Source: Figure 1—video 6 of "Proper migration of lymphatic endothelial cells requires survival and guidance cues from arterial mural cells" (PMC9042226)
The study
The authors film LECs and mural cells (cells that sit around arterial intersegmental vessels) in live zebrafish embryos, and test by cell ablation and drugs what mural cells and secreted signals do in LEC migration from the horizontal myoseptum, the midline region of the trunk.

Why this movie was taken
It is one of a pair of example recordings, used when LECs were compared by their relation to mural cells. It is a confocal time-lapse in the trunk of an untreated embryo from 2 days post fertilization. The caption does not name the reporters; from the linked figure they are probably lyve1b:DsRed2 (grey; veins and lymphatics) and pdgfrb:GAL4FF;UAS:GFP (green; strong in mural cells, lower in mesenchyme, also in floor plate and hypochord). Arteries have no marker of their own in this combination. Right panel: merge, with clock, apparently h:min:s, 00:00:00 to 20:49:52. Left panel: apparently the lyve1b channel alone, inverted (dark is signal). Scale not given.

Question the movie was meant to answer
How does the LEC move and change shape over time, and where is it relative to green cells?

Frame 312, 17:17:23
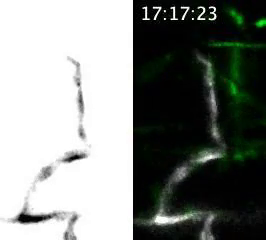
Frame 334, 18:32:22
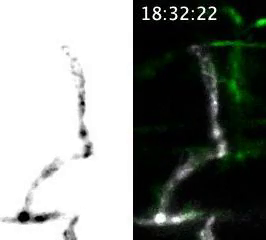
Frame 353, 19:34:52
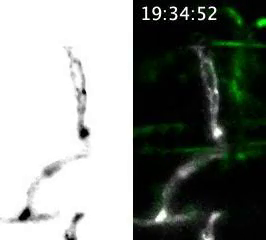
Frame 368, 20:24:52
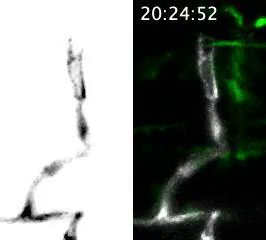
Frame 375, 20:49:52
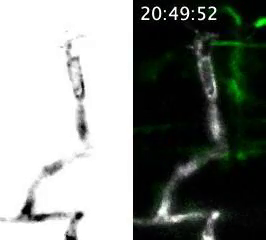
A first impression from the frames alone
The advancing front becomes a closed, pale-centred capsule behind an active tip. Seen: from about 17:42 the filled shaft resolves into two bright edges around a pale centre. By 20:49 the upper and lower ends are closed, with a narrow neck below and filopodia-like processes above. Inference: this may be an early lumen or large vacuole, a flat cell with thick edges, a nucleus that excludes the reporter, or an LEC parting around a mural process or artery. Lumen formation so close behind a migrating tip would be unusual, but confidence is low in projection.

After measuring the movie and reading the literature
Leading lymphatic cell arm widens into pale-centred frame
In one of one sprouts filmed at this stage without mural cell contact, the part of the sprout ahead of its bright cell body widens over about three hours from a solid strand into a long outline with a dim middle; whether this is a thin flat cell or an early fluid space was not tested.

This is one event in one sprout, and the tests that would settle its nature (z-sections, membrane, nuclear, junction and artery markers, dye) cannot be run on this projection. What follows separates what is seen from what is inferred.

Seen. Late in the movie the sprout climbs beside the spinal cord. Its front changes from a solid strand to two edges around a pale middle: 0 of 42 rows at frames 300-312, 6 at 319 (17:42), an unsteady rise, then 27-34 from 345 on, against 0 of 40 in the shaft below. The strand widens from 8-9 to 14-15 px. Signal per row holds while the edges part, then rises by about a third. "Closed capsule" is only partly right: closed area peaks at frame 360 and is small by 375, with struts across it. The mural-like cell is roughly 20 µm away.

Inferred. The bright cell body, probably holding the nucleus, is still on the horizontal limb when the front hollows and rounds the corner only at 327-338. In the movie with labelled nuclei, 5 of 983 nuclear rows look pale by the same measure. A looser measure gave 11 of 30 at one time, and a dim nucleus could be missed, so a nucleus is unlikely, not excluded. Parting round an artery is weakly opposed: no green inside, and in one movie the LEC runs beside the labelled artery. A thin, spread process with thick rims (about 43%) and an early fluid space (about 33%) both remain. Shifting windows favour the first; the late signal gain, parallel edges and narrow neck count against it. I cannot tell them apart.

Repetition. A clear repeat was found in 0 of 5 movies, of which 3 are fair comparisons. Figure 1-video 5 and Figure 4-video 9 lack it. Figure 1-video 4 has gaps of 12-39 px against 136 here, and its paired edges mostly vanish on smoothing. No claim about LECs in general follows.

In print. The passages and figures opened, Figures 1, 2, 4 and three supplements, do not describe or plot it; Figures 3, 5 and other supplements were not opened. The nearest paper opened, PMC4610218, describes cell hollowing in blood sprouts of the same trunk. Left as new is only that a pale centre appears so near a moving lymphatic tip, once, and my searches covered open titles and abstracts only.

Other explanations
(1) Early lumen or merging fluid spaces, about 33%. For: long parallel edges, tapered neck, small spaces of 6-20 px followed by one of 136 px. Against: closed area falls to 27 px by 375; no seen continuity with the shaft below. Untestable here. (2) LEC parting round an unlabelled structure, about 15%. For: no artery marker; two walls re-joining fit it. Against: no green rise inside, and in 1 labelled movie the LEC runs beside the artery; other structures are untested. (3) Nucleus excluding DsRed2, about 6%. Test run on Fig4-video9 with labelled nuclei: 5 of 983 nuclear rows over 40 time points were pale by the same measure, and the mean profile is single-peaked. Against this test: it is one movie and few cells, a looser depth measure gave 11 of 30 rows at frame 70, and a dim nucleus could have entered unseen. (4) Display, compression or focus artefact, about 3%: seen in both panels and absent in the adjacent shaft.

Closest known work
Nearest opened: PMC4610218, zebrafish trunk blood sprouts form unicellular lumens by membrane invagination and cell hollowing. Same: trunk endothelial sprout opening a space. Differs: blood vessel, perfused from the aorta, with junction markers. PMC11841990 (opened, passages): water inflow raises tip cell volume in blood sprouts; no LEC. PMC7904002 (opened, passages): lumenised connections from secondary sprouts, not a hollow LEC front. PMC8205915 (opened, passages): lymphatic versus venous sprouts, lumen mentioned for veins. PMC9042226 (opened): same movie, hollowing not mentioned in passages read. PMC11550478, PMC8380458, PMC6119192: abstracts only. Left as new: only the timing and place of a pale centre in one LEC sprout, of unknown nature.

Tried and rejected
"Signal is conserved throughout": rejected, true only to about frame 349. Fixed-threshold hole filling mostly found nothing, as the centre is not empty; a threshold sweep replaced it: at most 4 px in Fig1-video5, 3 px in Fig4-video9, 12-39 px in Fig1-video4. The Fig1-video4 double-edge count (77 of 136 rows) fell to 0-7 rows at sigma 1.5, so not used as a repeat. The Fig4-video5 count (29-60 of about 150 rows) was not used, as lifeact marks cortex. The kymograph path missed the curved lower sprout; only its vertical part was used. An early peak count was spurious at the corner.

